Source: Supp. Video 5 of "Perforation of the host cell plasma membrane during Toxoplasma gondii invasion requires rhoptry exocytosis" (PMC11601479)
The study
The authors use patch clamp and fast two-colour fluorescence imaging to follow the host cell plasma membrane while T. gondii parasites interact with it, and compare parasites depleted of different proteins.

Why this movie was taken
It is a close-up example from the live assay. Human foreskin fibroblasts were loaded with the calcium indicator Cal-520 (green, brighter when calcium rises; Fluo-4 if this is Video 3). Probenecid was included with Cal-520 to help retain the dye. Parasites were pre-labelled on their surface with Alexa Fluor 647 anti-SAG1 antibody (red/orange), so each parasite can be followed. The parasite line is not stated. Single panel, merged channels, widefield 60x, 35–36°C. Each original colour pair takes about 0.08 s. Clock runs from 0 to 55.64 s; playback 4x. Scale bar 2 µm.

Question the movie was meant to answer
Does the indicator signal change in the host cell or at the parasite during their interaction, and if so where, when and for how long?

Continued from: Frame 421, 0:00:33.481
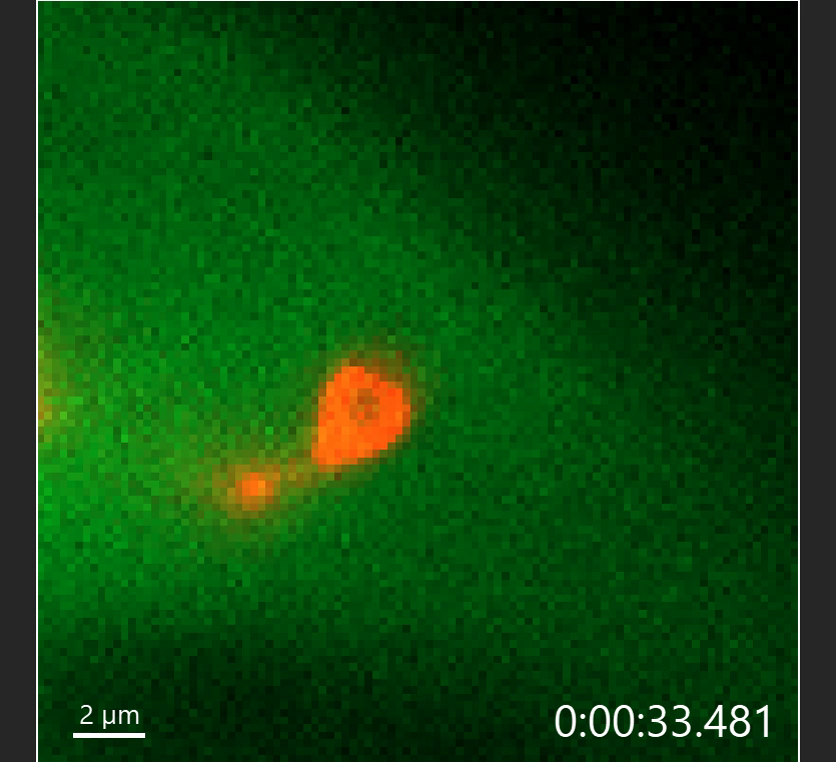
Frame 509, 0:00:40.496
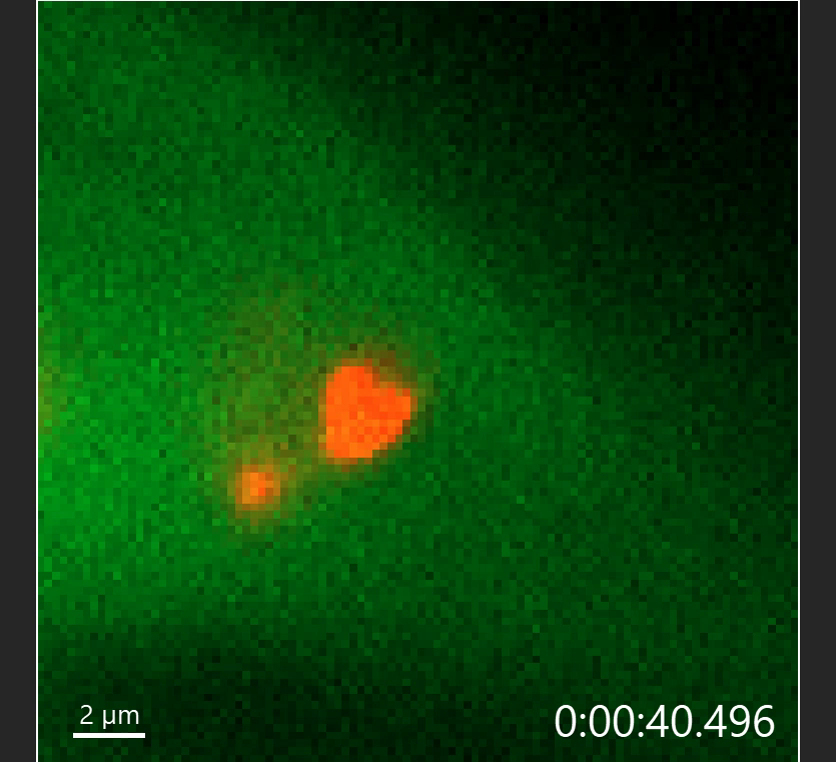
The labelled part of the parasite keeps shrinking while its weakly labelled patch opens to the front margin. The patch was enclosed by SAG1 and now forms a notch there, continuous with the dim zone ahead of the body, which strengthens a little further. The tapered rear blunts and withdraws about 0.4 µm from the nearly fixed knob, and the densely labelled area falls by roughly another tenth. Continued entry through the front would produce this, with the notch marking the stripped part seen partly end-on. In other work tachyzoites twist as entry ends, helping seal the vacuole, so rolling may contribute to the new outline; an uninternalised body could also roll.

The SAG1 haze stays behind the knob until about 37 s, then swings around it and by 40.5 s lies beside the parasite. That favours a flexible trail of shed surface tethered at the knob and sweeping through the medium, though an out-of-focus body remains possible. The discrete thread fades into this haze, so a clean break cannot be confirmed.

Host Cal-520 shows no focal rise at the body or knob, so this late remodelling brings no detectable new breach.

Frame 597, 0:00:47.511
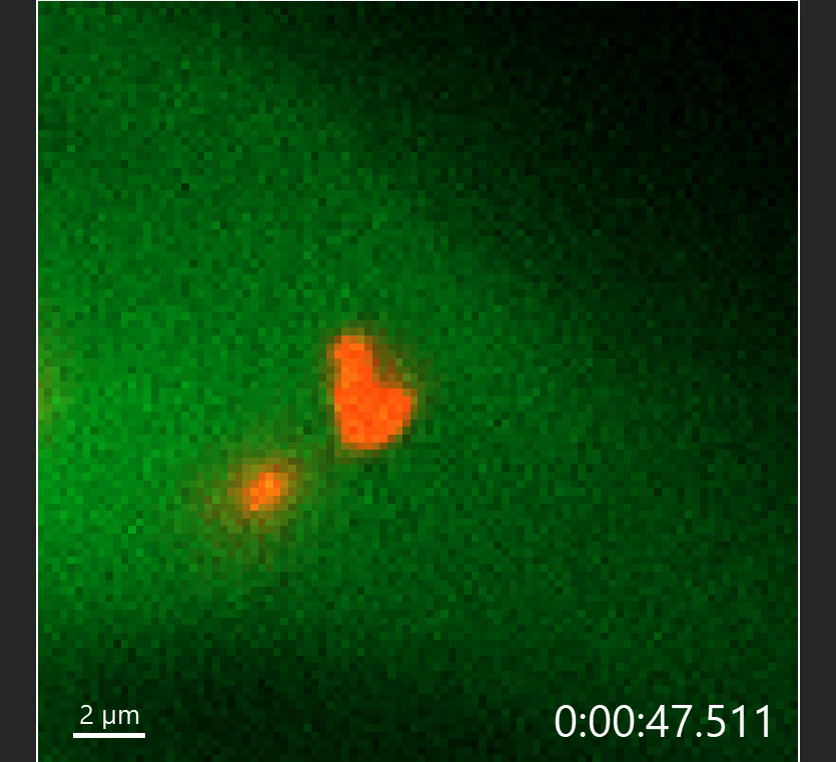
The parasite is probably rolling or flexing at its contact site while the last of the shrinkage occurs in its labelled surface, whose area falls from about 4.5 to 3.9 µm². At about 44 s a thin, hooked SAG1-labelled projection appears at the front margin beside the notch. It alternates between a fine point and a blunt lobe, and at 47.5 s is nearly 1 µm wide. The parasite's apex is an unlikely source, because the calcium spot and label loss placed the apex at the notch, where SAG1 is weak. More likely the projection is outside surface, heavy with antibody, or the parasite's tail swinging into view. Such motion would suit the twisting described at the end of entry, but does not prove that it is complete.

The rear knob drifts about 0.4 µm toward the body by 46.7 s, roughly keeping pace with its retreating edge, and then starts to fall back. The two may still be linked, though no continuous thread is resolved. The SAG1 haze swings from beside the parasite to the far side of the knob, further supporting a flexible trail anchored there.

Host Cal-520 shows no focal rise around body or knob, so this movement opens no detectable new calcium leak.

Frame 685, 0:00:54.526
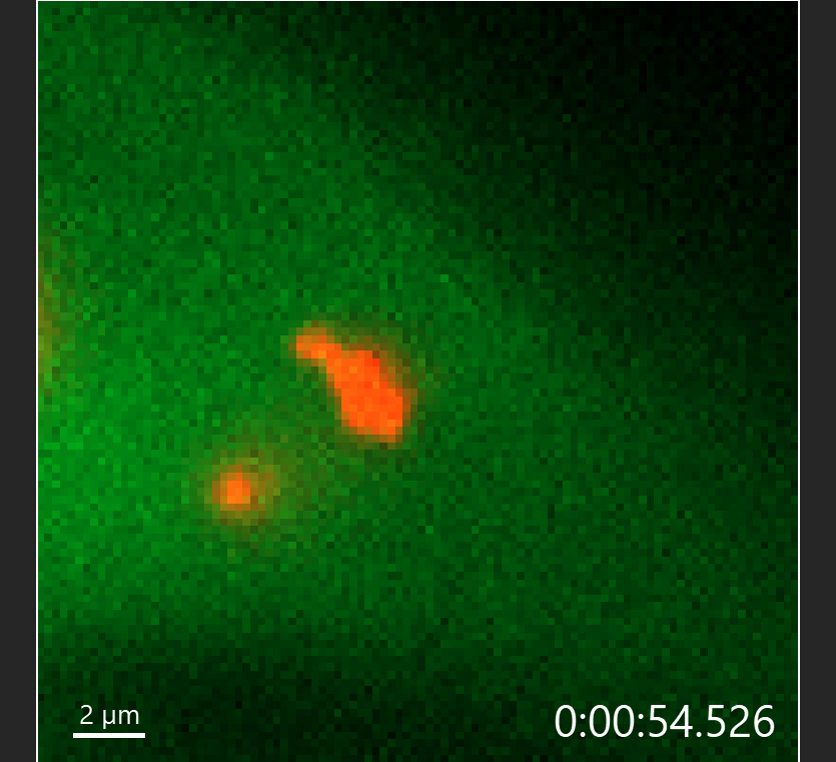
The parasite is still turning or bending, but entry no longer advances visibly: its densely labelled area holds near 3.8–4 µm² instead of shrinking. The labelled body becomes longer and narrower as its axis swings by about 20°, with a dim zone still along its front flank. Either the parasite is inside apart from label-laden surface left at the entry site, or it has stalled partway; pre-applied antibody cannot distinguish these.

From about 51 s the front lobe narrows, swings roughly 1 µm around the body and ends as a bent projection, while the notch beside it closes. This flexibility fits antibody-laden surface being twisted or drawn out, as the rear was, although a moving tail remains possible. A labelled apex is less likely, because label had already been lost at the apical front.

The rear SAG1 knob now moves independently, drifting about 0.8 µm away from the body, mostly before 51 s, and then settling. A broken or slack tether fits best, although the SAG1 haze swings into the widening gap and could hide a fine thread.

Host Cal-520 still shows no focal rise. The only detected host transient remains the one near 6 s, so later shape changes and separation proceeded without another detectable breach.

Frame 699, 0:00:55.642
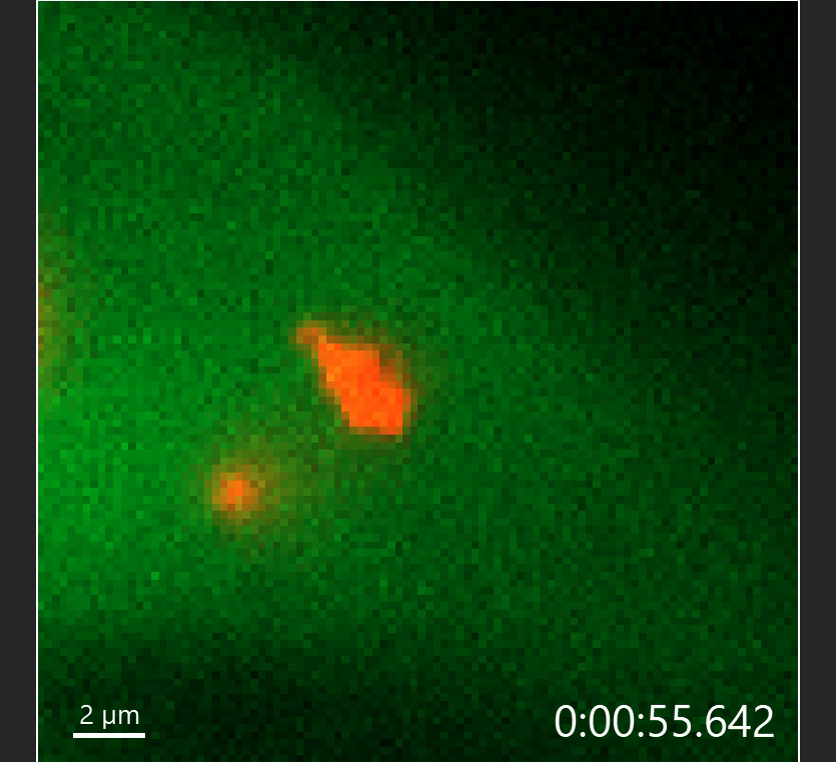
The parasite is still twisting or flexing when the recording ends. Within about 0.3 s its bent front projection narrows and lines up with the body, giving a tapered profile. Its dim tip then wavers by a few tenths of a micrometre. The taper resembles an apex, but the calcium spot and the loss of label lay at the apical front beside it, so a soft extension of antibody-laden surface or a flexing tail fits better.

The rear SAG1 knob stays in place with its haze beside it, so the parasite moves without visibly pulling on it. That agrees with a broken or slack link, though the haze could still hide a thread.

Host Cal-520 shows no new rise around either. Over the whole movie the host shows one detected calcium rise: it began at the apical tip near 6 s, spread through the visible cytosol within half a second and cleared by about 9 s. A confined apical signal lasted until about 13 s. The best reading is a brief apical breach followed by entry through that end, supported by the gathering of label there, the dim front that followed and the shrinking labelled surface. How much of the parasite ended up inside cannot be read from pre-applied antibody.

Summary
A *Toxoplasma* tachyzoite glides on an actin-myosin motor. In other work, its apical end delivers rhoptry proteins into a host cell, with a brief breach of the host membrane, before it enters through a moving junction that shaves bound antibody off its surface (PMC9839348). Here the parasite glided across a fibroblast with its weakly labelled apical end leading from 0 to about 6 s. By 6.06 s host Cal-520 had flashed around that tip; the peak halved within 0.16 s as calcium and dye spread, and the host returned near baseline by about 9 s. Gliding paused with the flash. A small Cal-520 spot stayed at the apex until about 13 s. From about 9.5 s anti-SAG1 gathered at the same tip, and from about 13 s the labelled body shortened. By about 25 s a dim, label-poor front had emerged beyond the tip, while a rear SAG1 knob was pinched off and left behind. The labelled surface shrank and brightened until about 46 s, then only rolled or flexed. Entry through the apical end is very likely; its completion is not shown, because antibody applied beforehand cannot report enclosure.

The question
Yes: the indicator changed in the host and then at the parasite. Host Cal-520 rose within 0.16 s (5.90–6.06 s), by about 44% at 1–2 µm from the apical tip and 6% at 8–10 µm. By 6.54 s this had flattened to roughly 10–15% across the visible cytosol, and it fell to 1–2% by about 9 s. A confined spot under 1 µm across emerged at the apex from 6.2–6.5 s, peaked near 8 and 9.3 s, and was gone by about 13.5 s. No later focal host rise was detected. The movie answers where, when and for how long clearly for this one parasite, but only partly what the signals mean: it cannot separate external entry from store release, or show which compartment held the spot.

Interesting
1. The apical spot grew while host calcium fell, and outlasted the host transient by about 4 s without a halo. Host dye may have entered an apical parasite compartment, or a host pocket may have been trapped. Similar dots appear in the companion recordings of invading parasites. A parasite depleted of the rhoptry-secretion protein NdP1 instead gave a slower, longer host rise, no clear apical dot and no entry; that is one cell with Fluo-4. I am confident of the spot but not of its location. A calcium-insensitive host dye, together with parasites expressing their own calcium sensor, would separate dye transfer from a calcium rise.

2. Gliding stopped with the flash, label gathered at the apex about 3.5 s later, and shortening followed after about 7 s. The lag may be the time needed to build a working junction, a moderately confident guess from one event. Many parasites could be aligned to their flash, with RON2/RON4 imaged to time the junction, and compared with parasites unable to discharge rhoptries.

3. SAG1 was lost at two places: swept back from the entering front, and left behind the rear as a knob with a flexible haze. In gliding parasites swept antibody is also shed as a trail (PMC9839348), so I favour a surface cap over a fragment of parasite, with moderate confidence. Cytosolic and inner membrane complex markers would show whether the knob contains more than surface, monovalent Fab would test antibody crosslinking, and a host membrane marker would test enclosure.

